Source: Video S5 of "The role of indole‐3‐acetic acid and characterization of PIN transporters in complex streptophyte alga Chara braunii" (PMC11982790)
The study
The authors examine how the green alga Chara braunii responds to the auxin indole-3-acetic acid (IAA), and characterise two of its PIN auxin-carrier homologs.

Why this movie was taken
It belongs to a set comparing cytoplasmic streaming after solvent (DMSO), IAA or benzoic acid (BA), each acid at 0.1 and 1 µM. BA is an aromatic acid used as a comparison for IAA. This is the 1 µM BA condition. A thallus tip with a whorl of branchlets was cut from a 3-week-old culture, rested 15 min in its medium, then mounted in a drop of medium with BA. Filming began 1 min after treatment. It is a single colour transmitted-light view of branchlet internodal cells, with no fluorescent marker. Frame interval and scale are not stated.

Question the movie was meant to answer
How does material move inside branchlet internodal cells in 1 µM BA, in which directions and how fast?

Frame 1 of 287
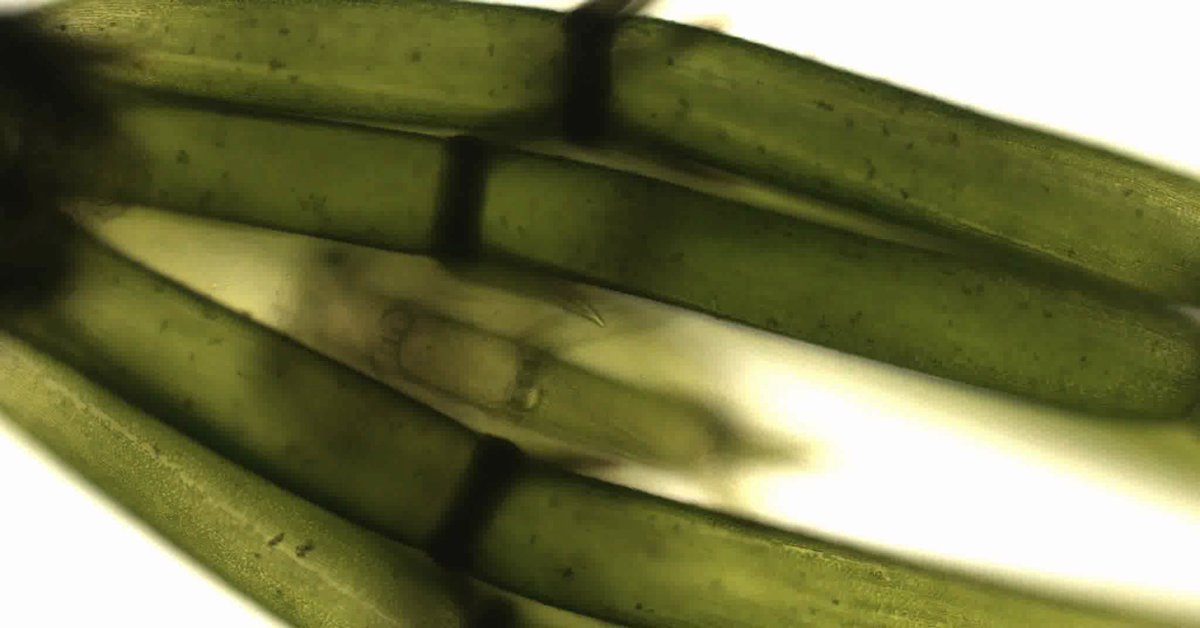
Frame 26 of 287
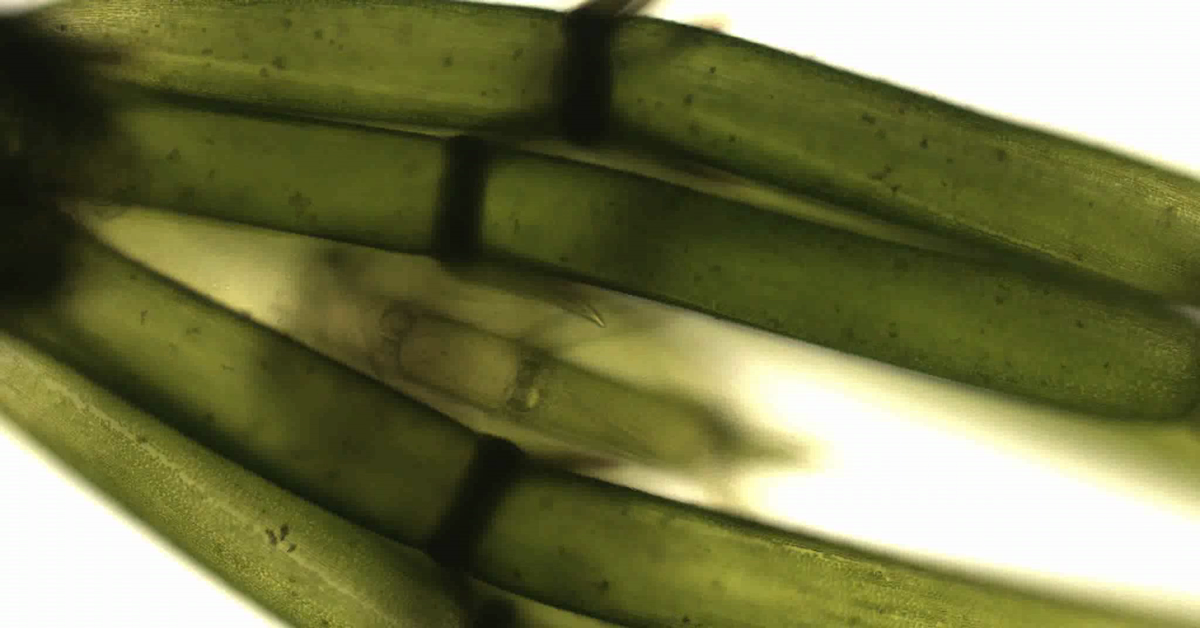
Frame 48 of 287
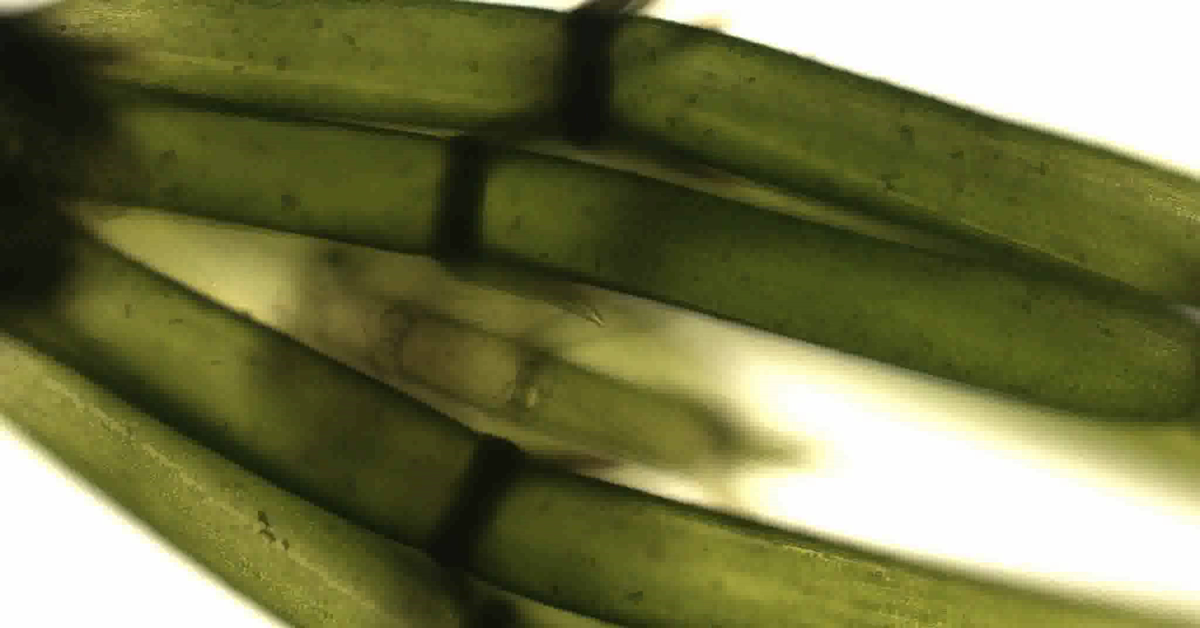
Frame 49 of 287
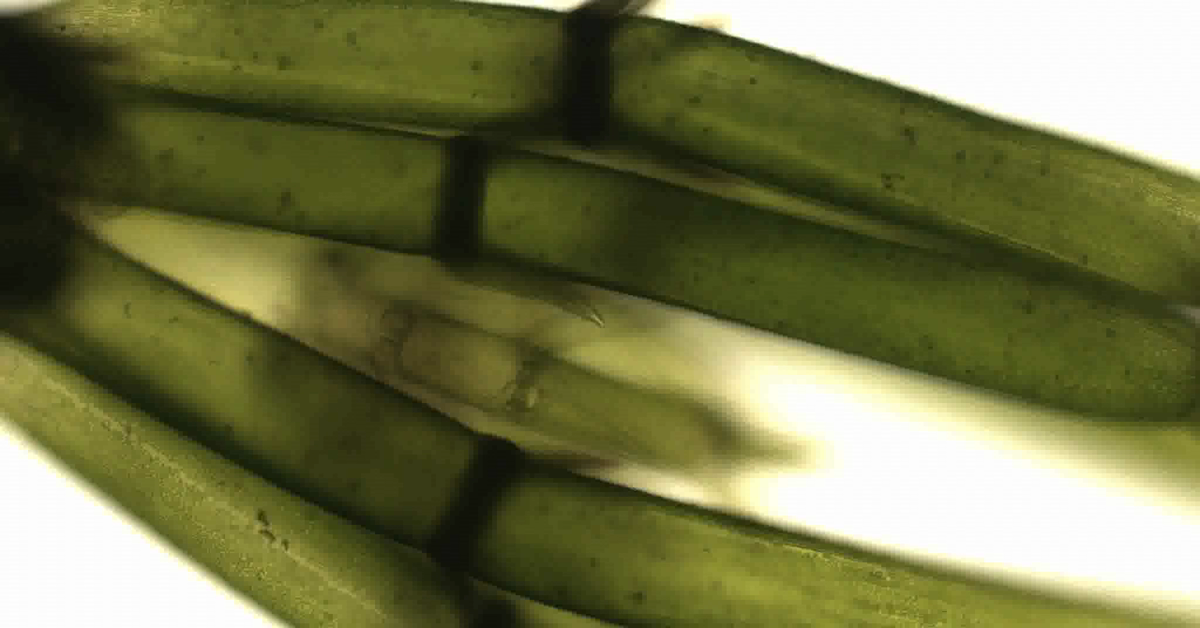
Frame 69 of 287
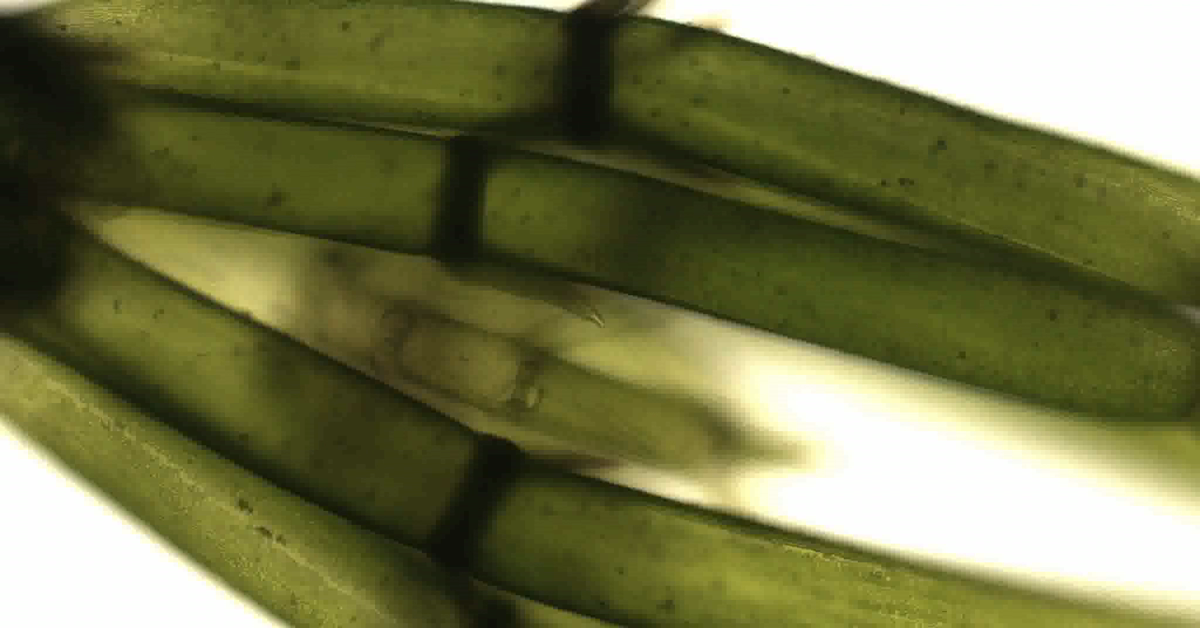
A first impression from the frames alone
A clump at the neutral line tumbles repeatedly in one sense, like an elongated body in shear, and could serve as a built-in shear meter. Seen in frames: the outermost internode's slow clump passes through upright near frames 10-25, again near 139-149, and again near 229-237. Between turns it lies close to the stripe's direction. The later turns have the sense that the opposing flank streams would impose. The uppermost outer internode's clump tips from upright toward the cell axis between about 149 and 208. Established knowledge: an elongated body in simple shear turns quickly across the flow, lingers along it, and has a period set by shear rate and aspect ratio. Inference: half-turns roughly 85-130 frames apart would report the local shear. As a rough estimate for a body 2-3 times longer than wide, that is slightly under 0.1 per frame. This is the order expected from two lanes moving at about 0.02 cell width per frame in opposite directions, half a width apart. The ratio of tumbling rate to lane speed needs neither scale nor frame interval, so it could compare treatments. Caution: the clump sheds pieces, changes shape, and its intervals are unequal.

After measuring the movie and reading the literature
Debris clump tumbles between opposing cell streams
In a giant algal cell, an elongated dark clump caught between two opposite streams turns end over end in one direction, fast when it lies across the flow and slowly when it lies along it, as a passive rod would in sheared fluid.

In the giant cells of Chara, cytoplasm runs up one side and down the other, and a pale chloroplast-free stripe marks the border. Shear between the two streams is established (PMC4590424). A dark elongated clump sits on this border in the outermost internode.

The first reader's observation holds. The clump passes upright at frames 12, 144 and 228 and turns counter-clockwise. Between about frames 28 and 139 it touches, joins and sheds other pieces, so that stretch cannot be read as one rigid body. From 139 to the end it is a single body of nearly steady shape (aspect ratio 2.27) and turns 263 degrees, with no backward excursion above 2.2 degrees. It turns at 5.3 degrees per frame across the flow but under 1 along it.

Two needed tests could not be run: actin was not imaged and streaming was not stopped, so passivity is inferred. A third was only partly favourable. A Jeffery orbit fits frames 139-287 with a residual of 2.6 degrees, against 17 for uniform rotation, and places the slow direction at 143.4 degrees; the stripe lies at 144.5. Fitted shear is 0.093-0.110 per frame. Other inclusions pooled over the movie give 0.082-0.088. Matched in time, the gradient is poorly sampled, and in frames 205-287 one estimate (0.036, at most 0.084) falls below the fit.

Direction is the stronger evidence. In the uppermost outer internode the shear is reversed and that clump turns clockwise. Across five movies, among bodies that turned over 30 degrees, sense matched local shear at 19 of 20 sites (14.6 expected by shuffling, p = 0.013), and turning was faster across than along the flow in 18 of 20 tracks. Since this includes DMSO and IAA movies, benzoic acid is not needed.

Rates are less convincing. Eight of 22 tracks with clear predicted spin turned little, and six of 16 long tracks turned faster than the measured shear permits. Either my 40 px gradients are too smoothed, or some bodies rotate actively, as loose Chara chloroplasts do through actin rings (PMC12086157). For the main clump I still favour passive shear (about 0.85). The shear-meter proposal is not established: it roughly agrees for one body, while shape-corrected rates scatter widely.

The source paper reports only speeds (Fig. 7a and supplement). I found no printed tumbling orbit in a characean cell, but shear streaming and tumbling in shear are both well known, and older papers could not be opened. I judge this a new case of a known kind, of modest interest.

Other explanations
1. Active, actin-ring-driven rotation, as described for loose Chara chloroplasts (PMC12086157). For: it exists in this genus; 6 of 16 long tracks turned faster than measured shear allows. Against, for the main clump: no reason for a slow axis on the stripe and five- to seven-fold slowing along the flow. Not excluded by imaging. About 0.08 for the main clump; higher for some small bodies elsewhere.
2. Fragments rearranging or mask switching. True for frames 28-139. Against for 139-287: area and aspect ratio stay nearly steady and the turn is continuous. About 0.04.
3. Codec or drift artefact. Against: zero drift, opposite senses in different cells, smooth angle through refreshes. About 0.01.
4. Tilting in and out of the image plane read as a turn. Aspect ratio dips only to about 1.9 near frames 217-223. About 0.02.
5. Effect of benzoic acid. Same-sense turning with shear is also seen in DMSO, IAA and 0.1 µM BA movies, so BA is not needed; whether BA changes the rate was not tested.

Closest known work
Nearest: PMC12086157 (opened, passages): loose Chara chloroplasts are carried passively and many also rotate actively through actin rings, some anchored at the neutral line. Same: rotating bodies in Chara endoplasm, including at the neutral line. Differs: rotation is attributed to actin, with no orbit or flow-gradient comparison in the passages read. It cites Jarosch 1956 and Wasteneys 1996 on rotating chloroplasts, and Foissner & Wasteneys 1999 (title: wound-site microtubules passively co-align under streaming forces); none of these opened.
PMC4590424 (opened, passages): review; opposite bands, chloroplast-free neutral line, measured and predicted vacuolar shear. Differs: no tumbling body in the passages.
PMC4690613 (opened, passages): velocity gradient in Nitella streaming; no body rotation in the passages.
Five searches found no printed Jeffery-type orbit in a characean cell. Left as new: one fitted tumbling orbit at the neutral line, plus turning sense that follows local shear at 19 of 20 selected sites.

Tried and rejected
Measurements against the reading:
- Time-matched gradients were lower than the fitted shear in 205-287 and 1-60.
- 8 of 22 tracks with predicted spin of at least 1 deg/frame turned less than 30 deg; a DMSO body at (207, 87) turned 3 deg in 125 frames against a predicted -1.3 deg/frame, though it is ring-like and changes shape.
- 6 of 16 long tracks turned faster than the measured shear; one, at (1042, 180) in the main movie, turned -213 deg with no detectable shear (0.15 +/- 0.64 deg/frame).
- 2 of 25 tracks turned the wrong way.
- The clump's own speed against offset gave a weak slope (-0.066 +/- 0.026).
- The fit to frames 1-28 did not recover the stripe axis (127 deg).
Methods rejected: row-shift velocity profile, contaminated by static background and the clump; first segmentation, which merged touching pieces. Comparing treatments by turning rate was rejected: few bodies, wide spread. One run ran out of memory and one finished only four movies, with the fifth run separately.

